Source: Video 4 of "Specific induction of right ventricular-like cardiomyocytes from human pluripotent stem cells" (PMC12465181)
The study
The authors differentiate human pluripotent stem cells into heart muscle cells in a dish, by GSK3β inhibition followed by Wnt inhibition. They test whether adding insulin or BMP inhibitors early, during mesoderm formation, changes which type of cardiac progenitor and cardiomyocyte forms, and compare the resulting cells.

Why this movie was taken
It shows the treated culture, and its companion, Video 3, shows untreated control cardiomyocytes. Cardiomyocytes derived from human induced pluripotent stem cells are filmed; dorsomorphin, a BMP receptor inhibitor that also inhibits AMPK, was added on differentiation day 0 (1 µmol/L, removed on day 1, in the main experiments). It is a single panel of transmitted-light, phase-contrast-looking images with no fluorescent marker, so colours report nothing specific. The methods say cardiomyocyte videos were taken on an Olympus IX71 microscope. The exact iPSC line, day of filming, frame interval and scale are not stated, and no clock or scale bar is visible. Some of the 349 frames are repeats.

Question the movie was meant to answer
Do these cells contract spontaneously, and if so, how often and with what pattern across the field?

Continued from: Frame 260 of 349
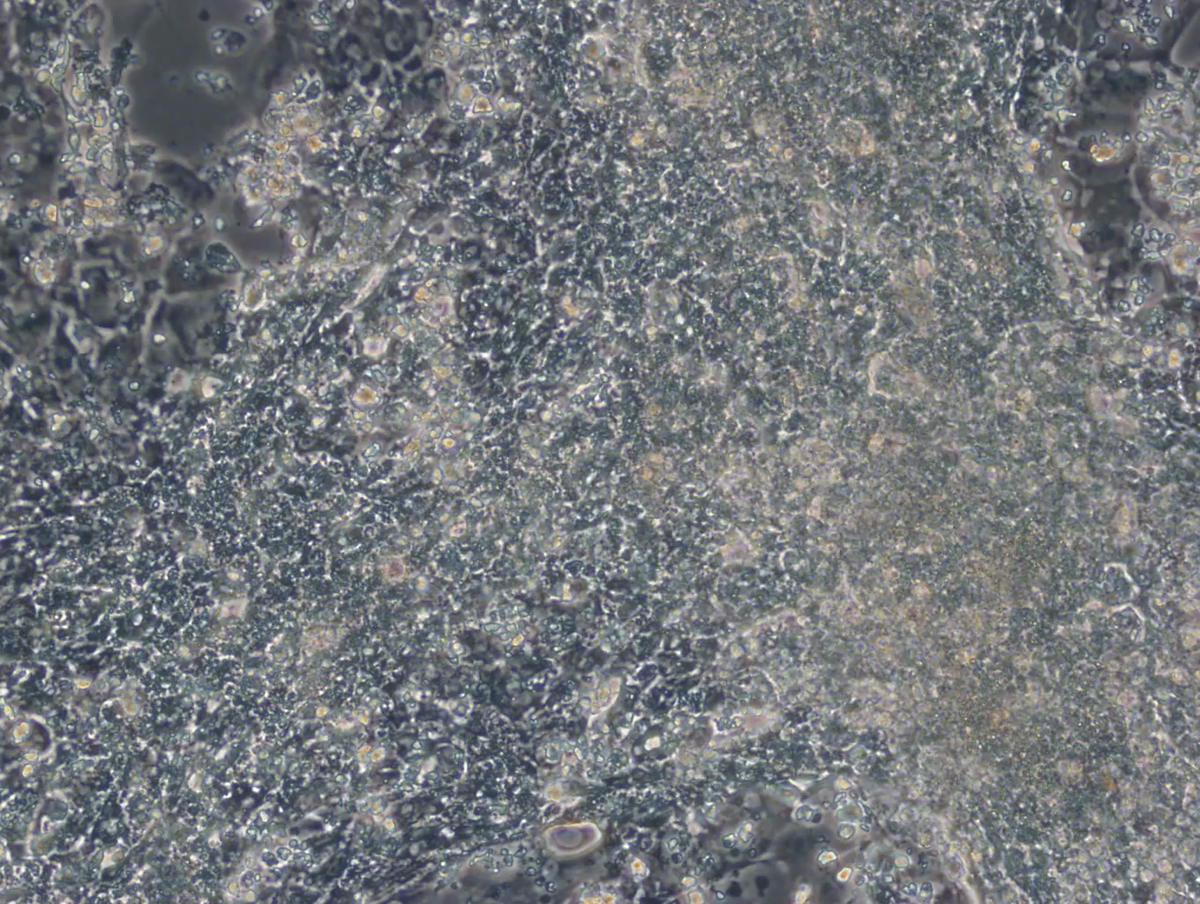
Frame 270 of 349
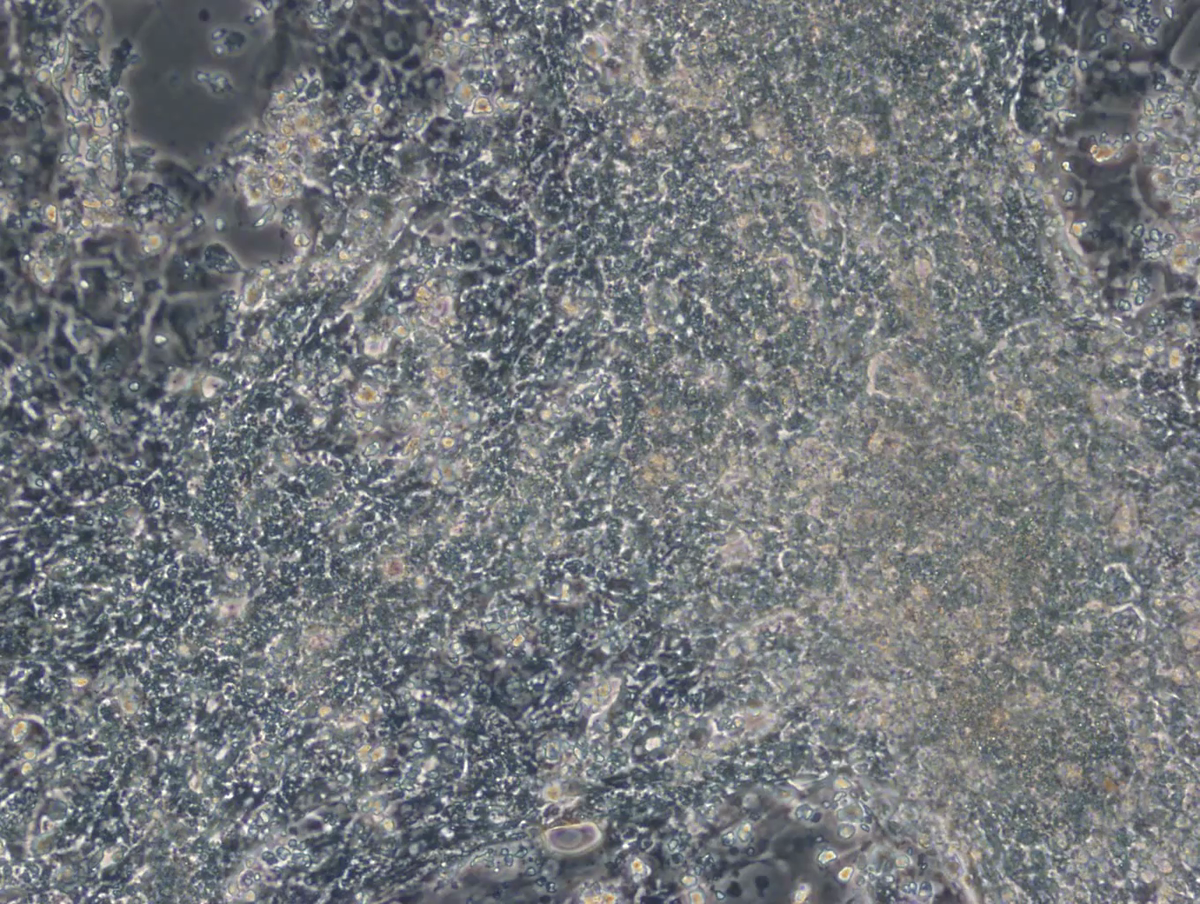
The sheet contracts for the third time. After a further few frames of rest, cells over about four fifths of the field jump together at frame 264, and by the current frame the movement has spread in full to the dense lower-left part. Inside the upper-left gap the pale rounded cell is first drawn toward the gap and then, as the contraction develops, drawn away past its resting position. That reversal belongs to the upstroke of one contraction and is not a return to rest. The large oval cell beside the lower gap and the large round cell near the lower-left margin move too.

The displacement pattern is nearly identical to those of the first two beats, and the lower left again completes its movement last. The same tissue is therefore probably driven along the same route each time. The rhythm, though, is irregular: this onset comes 103 frames after the last, against 159 before, because the rest shrank from about 89 to 39 frames. An unstable pacemaker, or a change in which cells lead, could cause that.

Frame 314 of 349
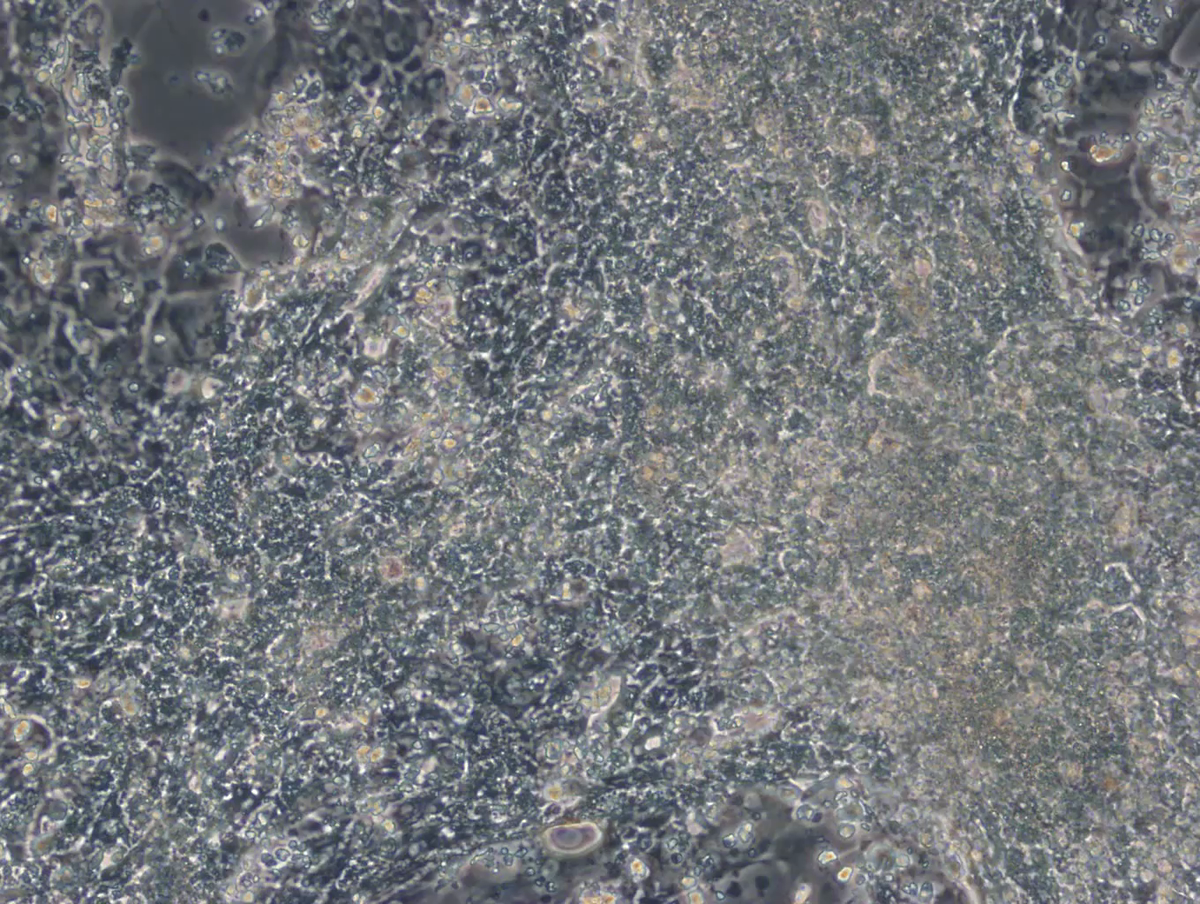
The third contraction is held through this stretch and follows the course of the first two. Average displacement eases by about a quarter and then stays level, with most of the sheet still shifted from rest. The large round cell near the lower-left margin returns and slightly overshoots, the pale flattened cell crosses from one side of its resting position to the other, and the small rounded cell on the left side is drawn steadily farther.

The late pattern again matches that of the preceding beat. Three repeats make the two-stage course a property of this sheet: an early group of cells shortens and begins to relax, and a later or slower group keeps pulling. Whether the two groups differ in cell type, calcium handling or only in when they are excited cannot be read from displacement.

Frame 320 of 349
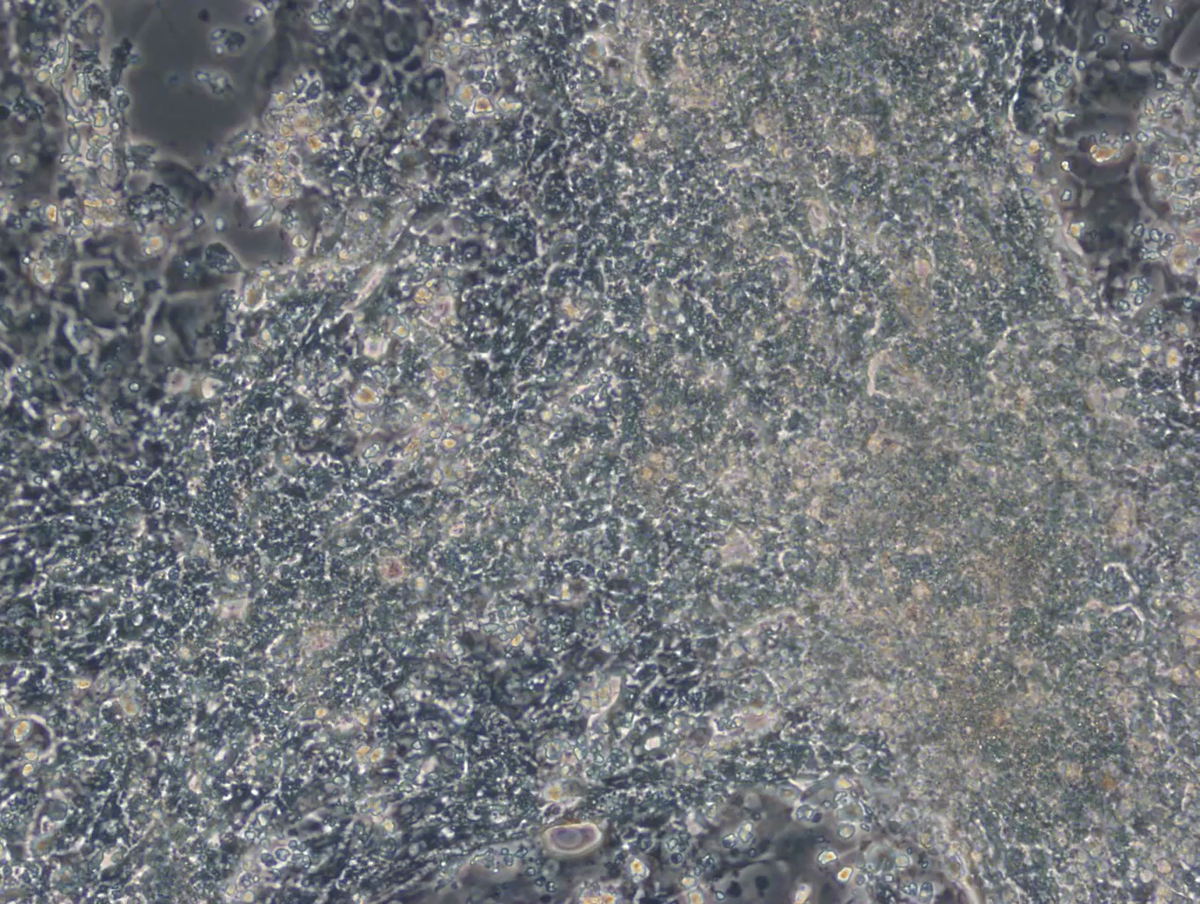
The third contraction begins to release. At the start of this stretch the upper part, the centre and the thick part between the right-hand and lower gaps slip part of the way back, and the spindle-shaped cell inside the upper-left gap shifts most of all. The dense lower-left part holds its full displacement, and the small rounded cell there is drawn slightly farther. The remaining frames repeat that camera image.

The order is the same as at the end of the second beat, with the lower left letting go last. The thick, hazy region clearly takes part, so its layers either contain contracting cardiomyocytes or are dragged by them. Late release in the lower left fits later activation or a longer action potential there, and the repeat makes a lasting regional difference more likely than a chance one.

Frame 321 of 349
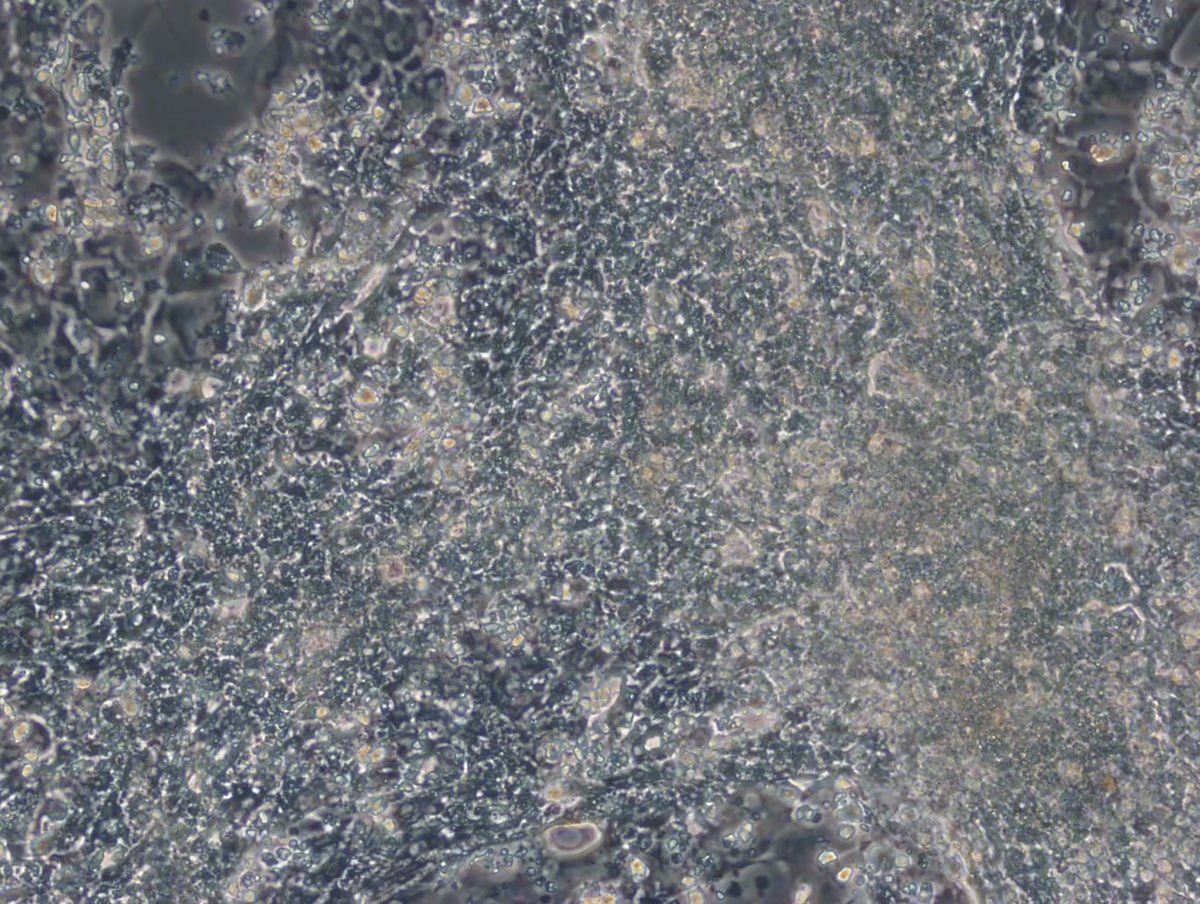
The sheet relaxes fully in this single frame step. The dense lower-left part springs back, bringing the pale flattened cell, the small rounded cell and the large round cell near the margin close to their resting positions, and no part of the sheet remains clearly displaced. The sharper granules and borders accompany this return.

The third contraction lasted 57 frames, against about 70 for the first and 64 for the second. It also followed the shortest rest. In heart muscle generally, an action potential that follows a short rest tends to be shorter, because repolarizing currents and calcium stores have not fully recovered. That could explain part of the difference, but three beats, timed only to the nearest camera image, are too few to show it.

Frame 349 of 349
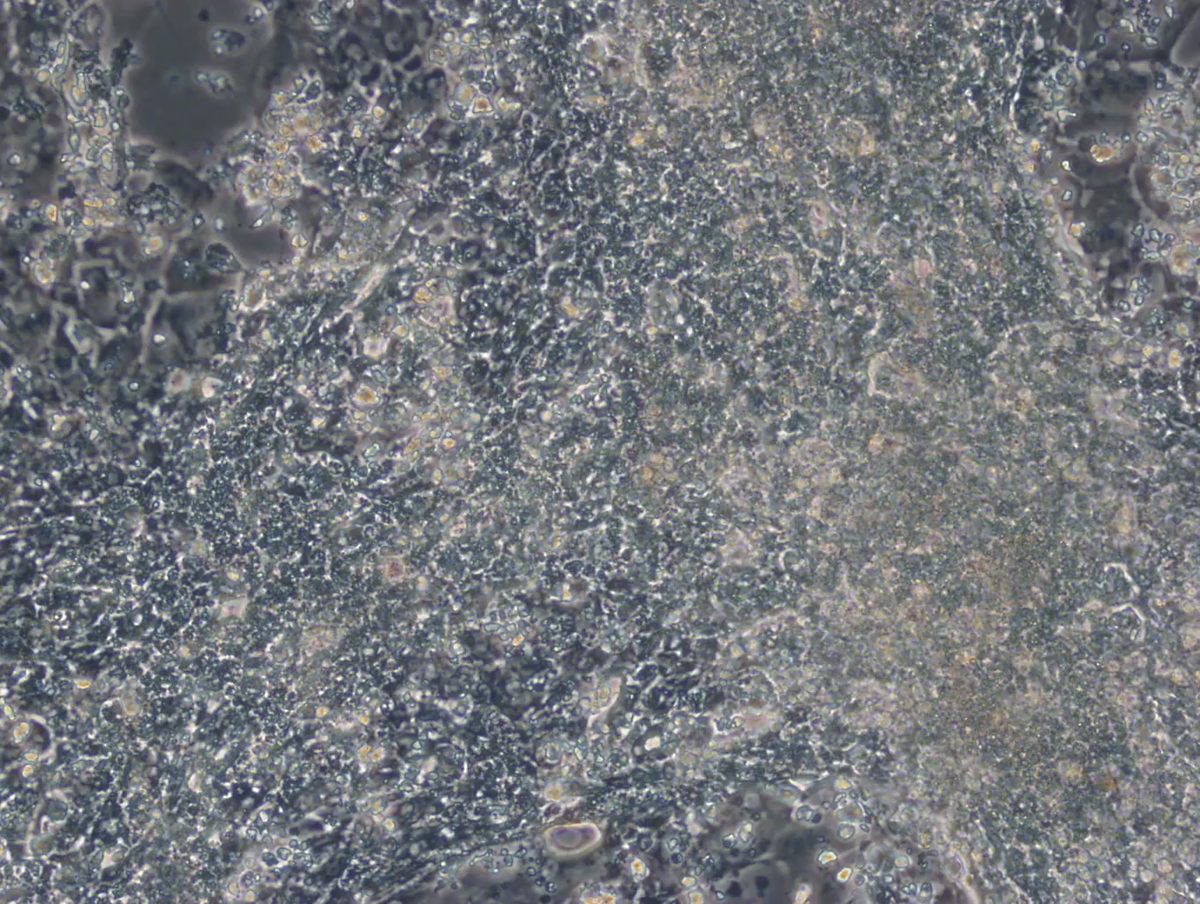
The sheet ends the film in diastole. Over these last 28 frames the spindle-shaped and pale rounded cells inside the upper-left gap, the thin flat cells at the gap and the cells of the dense lower-left part stay at rest. The two earlier rests lasted about 89 and 39 frames, so the absence of a fourth beat in so short a time does not mean that beating has stopped.

Across the film the culture has therefore contracted spontaneously three times, with onsets 159 and 103 frames apart and contractions of about 57 to 70 frames. Each one involved nearly the whole sheet, with the same pattern of local displacement, and the lower left was late to reach full displacement. The rhythm is slow in relation to the contraction's length and irregular. Nothing in this film by itself assigns these features to dorsomorphin, and without a known frame interval they cannot be turned into beats per minute.

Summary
The differentiated culture forms a dense, layered sheet that thins into cell-poor gaps, and it beats spontaneously. Only displacement reveals this, because nothing is labelled. In iPSC-derived cardiomyocytes generally, depolarization opens L-type calcium channels, stored calcium is released, and myosin shortens the cell until calcium is removed.

The sheet contracts three times, from frames 2 to about 65–72, 161 to 225 and 264 to 321, and rests in between. Each onset is abrupt and moves about four fifths of the field, by no more than a few percent of a large cell's length. Displacement then eases by a quarter to a third, is held in a different pattern, and is released abruptly. Bare gap floor stays still, and neighbouring cells move in different directions, so the stage is not moving. The regular compression refresh comes every 24 frames and displaces nothing; the sharp changes at frames 65, 161, 225 and 321 are real movements of the cells.

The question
Yes, the cells contract spontaneously. There are three beats in 349 frames, with onset intervals of 159 and 103 frames. The contractions are long, about 57 to 70 frames, and the rhythm is irregular, mainly because the rests differ (about 89 and 39 frames). The frame interval is not stated. If the file played in real time at 30 frames per second, which is only an assumption, intervals would be roughly 5.3 and 3.4 s and contractions about 2 s.

The pattern is sheet-wide and repeatable: displacement maps at matching phases of the three beats are nearly identical, which supports a coupled sheet. Movement is not uniform. Small patches compress by one to three percent while others stretch, and the dense lower-left part completes its movement last in all three beats and, in the second and third, clearly lets go last.

The untreated companion, Video 3, has the same number of frames, and beats about 13 times, every 26 or 27 frames or so, with contractions of about 12 frames. If both were recorded alike, the treated culture beats several times more slowly, less regularly, and with contractions about five times longer. Two films of single fields cannot prove that dorsomorphin caused this.

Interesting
First, slow beats with long contractions would fit more ventricular-like cells. In another study, human stem-cell-derived ventricular-like cells beat more slowly and had longer action potentials than atrial ones (PMC6946709). Lower temperature during filming, a different culture age or poorer calcium removal could also act: iPSC-derived cardiomyocytes slow down as they cool (PMC10098744). The contrast is clear; its cause is a guess. Voltage and calcium imaging at fixed temperature in many treated and control wells, with chamber markers, would decide.

Second, each contraction has an early and a late displacement pattern that do not resemble each other, and this repeats three times. Probably an early group of cells relaxes while another holds on. In other iPSC-derived sheets relaxation has fast and slow phases (PMC7511828). Calcium imaging at cell resolution, with motion tracking, would show which cells are active and which are dragged.

Third, the upper and right parts reach full displacement before the lower left. That fits conduction from one side, but a new camera image arrives only every six or seven frames, and mechanical order need not follow electrical order (PMC7511828). Fast optical mapping would locate the pacemaker and show whether the cell-poor gaps slow or steer the wave.

